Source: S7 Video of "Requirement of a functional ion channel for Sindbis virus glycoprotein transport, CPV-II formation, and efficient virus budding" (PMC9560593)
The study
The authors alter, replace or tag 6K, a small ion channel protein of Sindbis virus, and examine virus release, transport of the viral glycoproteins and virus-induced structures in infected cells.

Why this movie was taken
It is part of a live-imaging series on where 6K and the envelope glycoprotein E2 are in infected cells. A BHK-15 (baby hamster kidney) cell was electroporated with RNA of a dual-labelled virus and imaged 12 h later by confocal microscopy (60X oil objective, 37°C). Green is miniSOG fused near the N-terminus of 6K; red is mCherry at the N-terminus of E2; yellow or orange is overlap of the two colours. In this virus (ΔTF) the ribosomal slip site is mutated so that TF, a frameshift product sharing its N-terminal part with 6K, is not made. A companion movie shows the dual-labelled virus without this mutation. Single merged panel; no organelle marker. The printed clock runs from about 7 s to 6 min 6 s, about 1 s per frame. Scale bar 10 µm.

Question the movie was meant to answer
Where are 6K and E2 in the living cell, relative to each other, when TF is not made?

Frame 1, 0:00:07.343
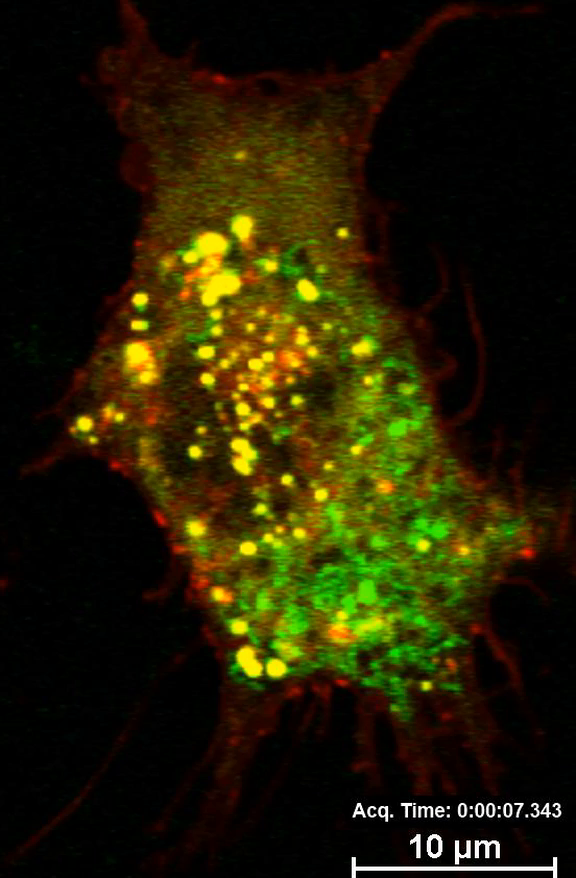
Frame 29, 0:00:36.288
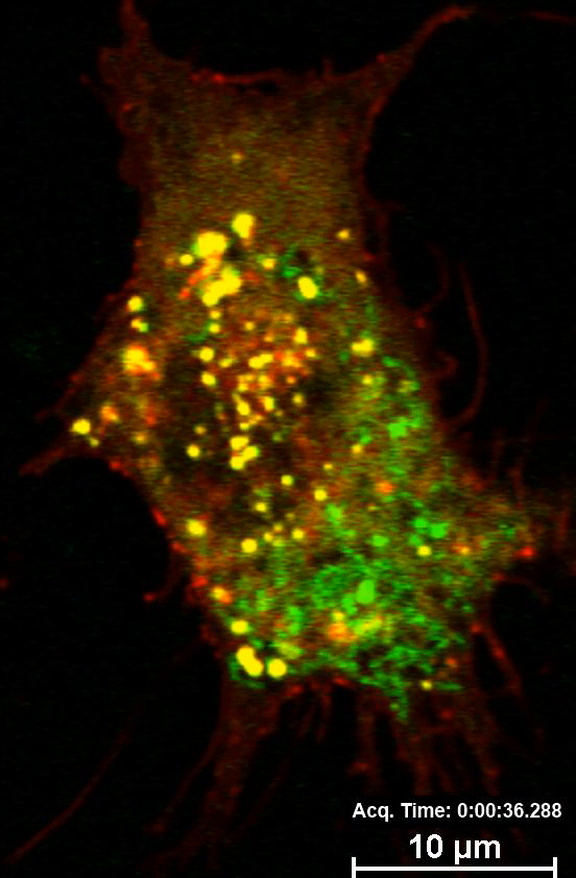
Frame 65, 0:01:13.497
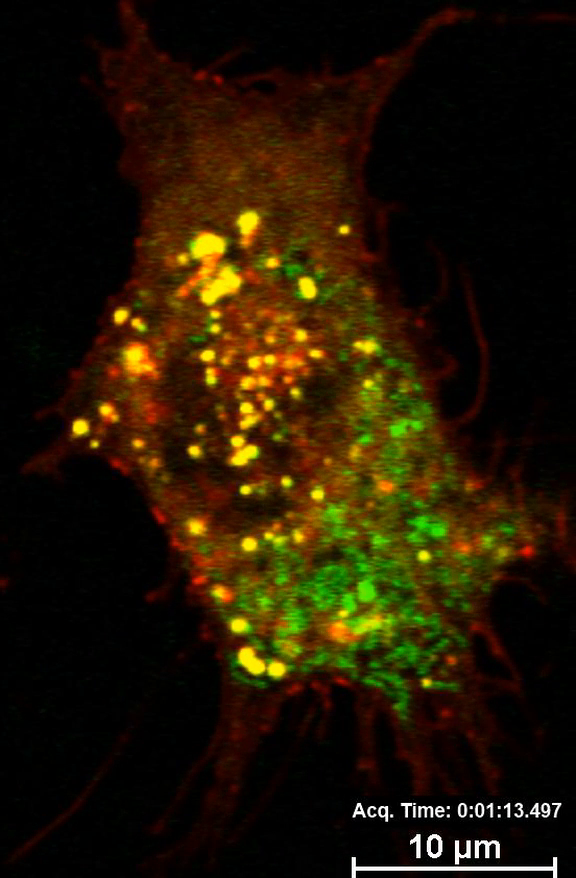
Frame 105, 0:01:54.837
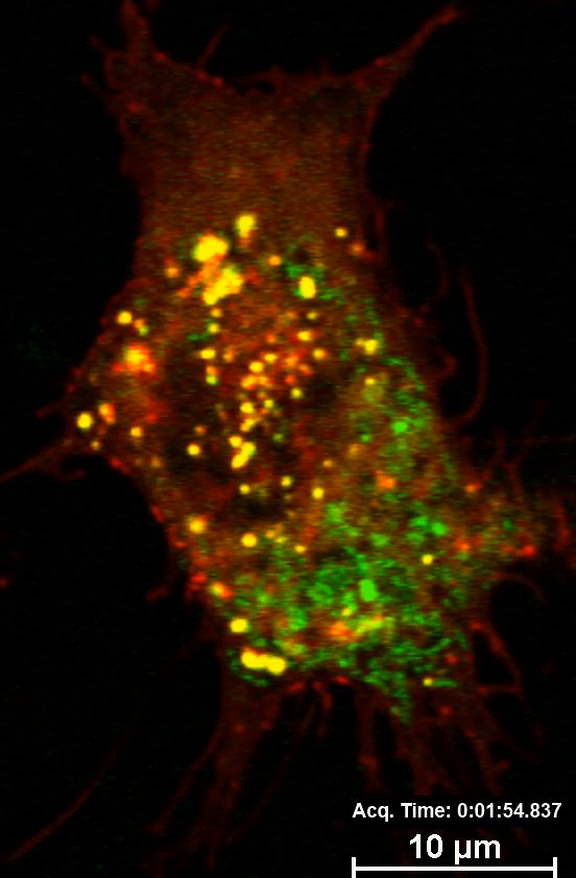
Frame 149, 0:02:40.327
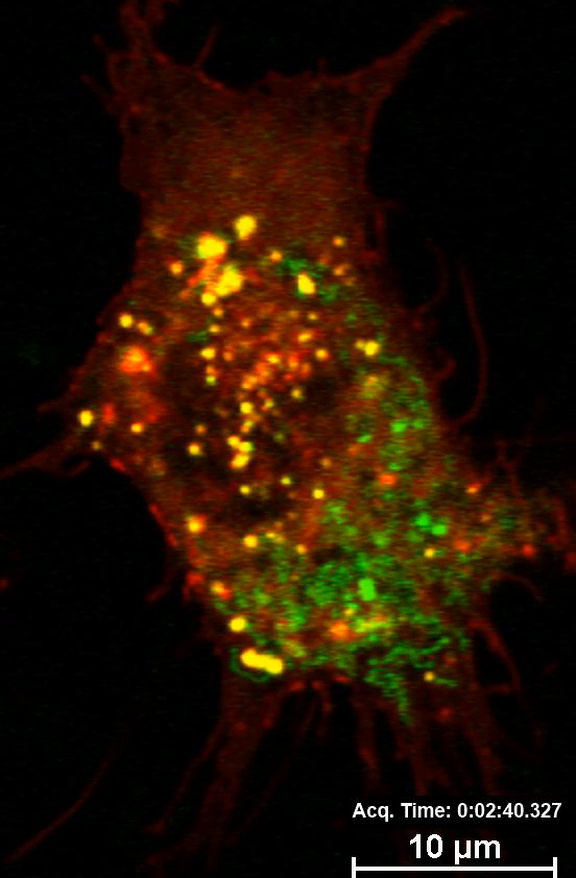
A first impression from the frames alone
6K-rich, E2-poor membrane keeps a one-sided territory although both proteins come from one polyprotein. Seen: miniSOG dominates a patchy meshwork with little mCherry, and its territory is kept for six minutes while E2 marks the edge and protrusions. Known: 6K and the E2 precursor enter the ER in one polyprotein, so newly made ER membrane should start with both. Inference: after cleavage, E2 may leave while 6K is retained or accumulates, and more strongly without TF. Another possibility is that young E2 is present but dark because mCherry matures slowly, while miniSOG becomes fluorescent sooner. The companion virus with TF shows more overlap, so slow maturation alone would have to act differently there.

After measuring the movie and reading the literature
Green-only zone may not be viral 6K
In the one cell filmed, one side holds a lasting green network with little of the red envelope protein; whether this is a territory of the viral 6K protein or partly the cell's own natural glow cannot be told from the movies.

The first reader saw a green territory along one side and the base of a Sindbis-infected hamster cell, poor in red E2, and read it as membrane rich in viral 6K.

The picture is right, in the one ΔTF cell filmed. About a fifth of the green area is green-dominant, and the map of where green prevails still correlates 0.89 with its start after six minutes. At organelle scale the basal mesh late in the movie shows almost no match with red, whereas puncta correlate at 0.87. In the TF-positive companion (two cells) only 0.4% of the green area is green-dominant, and green and red trace the same ER tubules. One cell against two, of different appearance, cannot show a role for TF.

What the mesh is remains untested: there is no unlabelled control, organelle marker or antibody stain for this virus in BHK cells. Bleaching gave a hint. At matched brightness, green-dominant pixels keep about 0.60 of their green after three minutes and the others 0.41-0.53, while in S3 the classes do not differ. But within the same 40-px tile the gap shrinks to 0.59 against 0.54 (30 of 44 tiles), and in the mesh-bearing lower half it is not significant at three minutes (15 of 25, p=0.20; at six minutes p=0.045). In S6, greener pixels even fade faster. So bleaching supports a second green source only weakly.

As haze fades, the mesh resolves into worm-like strands, less mobile than peripheral S6 ER tubules. Red-poor neighbours in S3 contain slowly fading green granules. This suits mitochondria-like autofluorescence, which I infer and slightly favour. Against it, the S7 neighbour sliver averages 8 grey levels and the mesh 134, and published mitochondrial autofluorescence bleached fast under laser light. 6K-rich, E2-poor ER is practically as likely. Slow mCherry maturation alone is unlikely, because S6 ER is red throughout.

The source paper says that 6K-E2 colocalization is unaffected by loss of TF. Fig 4G shows the territory, but its enlarged box leaves out the basal mesh. FLAG-6K figures support ER and some Golgi but carry no E2 stain. If the signal is 6K, the broad result is ordinary: reviews place 6K mainly in ER and E2 also at the surface. Chikungunya EGFP-6K was not found in mitochondria.

Conclusion: territory confirmed in 1 of 1 cell; identity and cause undecided. An mCherry-E2-only cell imaged at the same settings with a mitochondrial dye would decide it.

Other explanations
1. Real 6K-rich, E2-poor ER or other membrane after polyprotein cleavage (about 38%, practically level). For: brightness far above the neighbour; weak paired bleaching effect; 6K mainly ER-resident while E2 is also at the plasma membrane; source finds miniSOG-6K mainly in ER. Against: shape and slow movement unlike the S6 ER net, and the remaining bleaching difference. Any role of missing TF is untested: 1 ΔTF cell against 2 TF-positive cells.
2. E2 present but mCherry immature (about 5% as main cause). For: mCherry needs time to mature (established knowledge). Against: in S6, same tags, ER is red throughout, G-R correlation 0.78-0.90.
3. Released miniSOG, or miniSOG fading differently in another compartment (about 12%). S6 shows that fading does vary by class; otherwise untested.
4. Display, saturation or codec alone (about 5%). Against: about 1% saturation, and the territory is visible in separate channels.
Separately, cell stage, health or focal plane may explain the S6/S7 difference under any of these: S7 shows puncta without a reticulum. The authors ascribe another difference in E2 pattern to imaging plane.

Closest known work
Nearest: PMC12197650 (passages opened), review: 6K mainly ER-resident; RRV 6K colocalizes with calnexin while E2 is in internal membranes and at the plasma membrane (citing Taylor 2016, not opened). Same: partial separation of 6K and E2. Left as new: only a one-sided, lasting E2-poor green territory in one live ΔTF cell, identity unproven.
PMC5580485 (passages opened), review: 6K stays at interior membranes; TF goes into particles.
PMC6655611 (passages opened): transfected CHIKV EGFP-6K in ER, partly Golgi, not mitochondria; another virus, no polyprotein.
PMC3471854 (passages opened): mitochondrial flavin-like autofluorescence mimics GFP. Same pitfall, but in a parasite, and it bleached rapidly under laser light, which counts against slow fading as a signature of autofluorescence.
PMC4690852 (passages opened): mCherry-E2 virus with delayed surface expression; calls mCherry fast-maturing.

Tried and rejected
My first claim that bleaching shows a second fluorophore: the unpaired tile test (0.60 n=48 against 0.48 n=92, p=7e-6) mixed regions; the paired test cut the difference to 0.05 and lost significance in the lower half at 3 min. Tiles come from one cell and are not independent replicates. Exponential fits: near-linear decay, parameters meaningless. Two-component bleaching maps: motion and saturation artefacts. Late- or early-selected S3 pixels (0.998 or 0.46): selection bias. S6 strictly green-only pixels: too few; two late-selected spots kept 0.70 and 0.52. S7 neighbour sliver: 7.7, 7.4, 4.9 over time, slow fading but selected on the mean and very dim. S4 viewed only; its clock is the same in first and last frame.

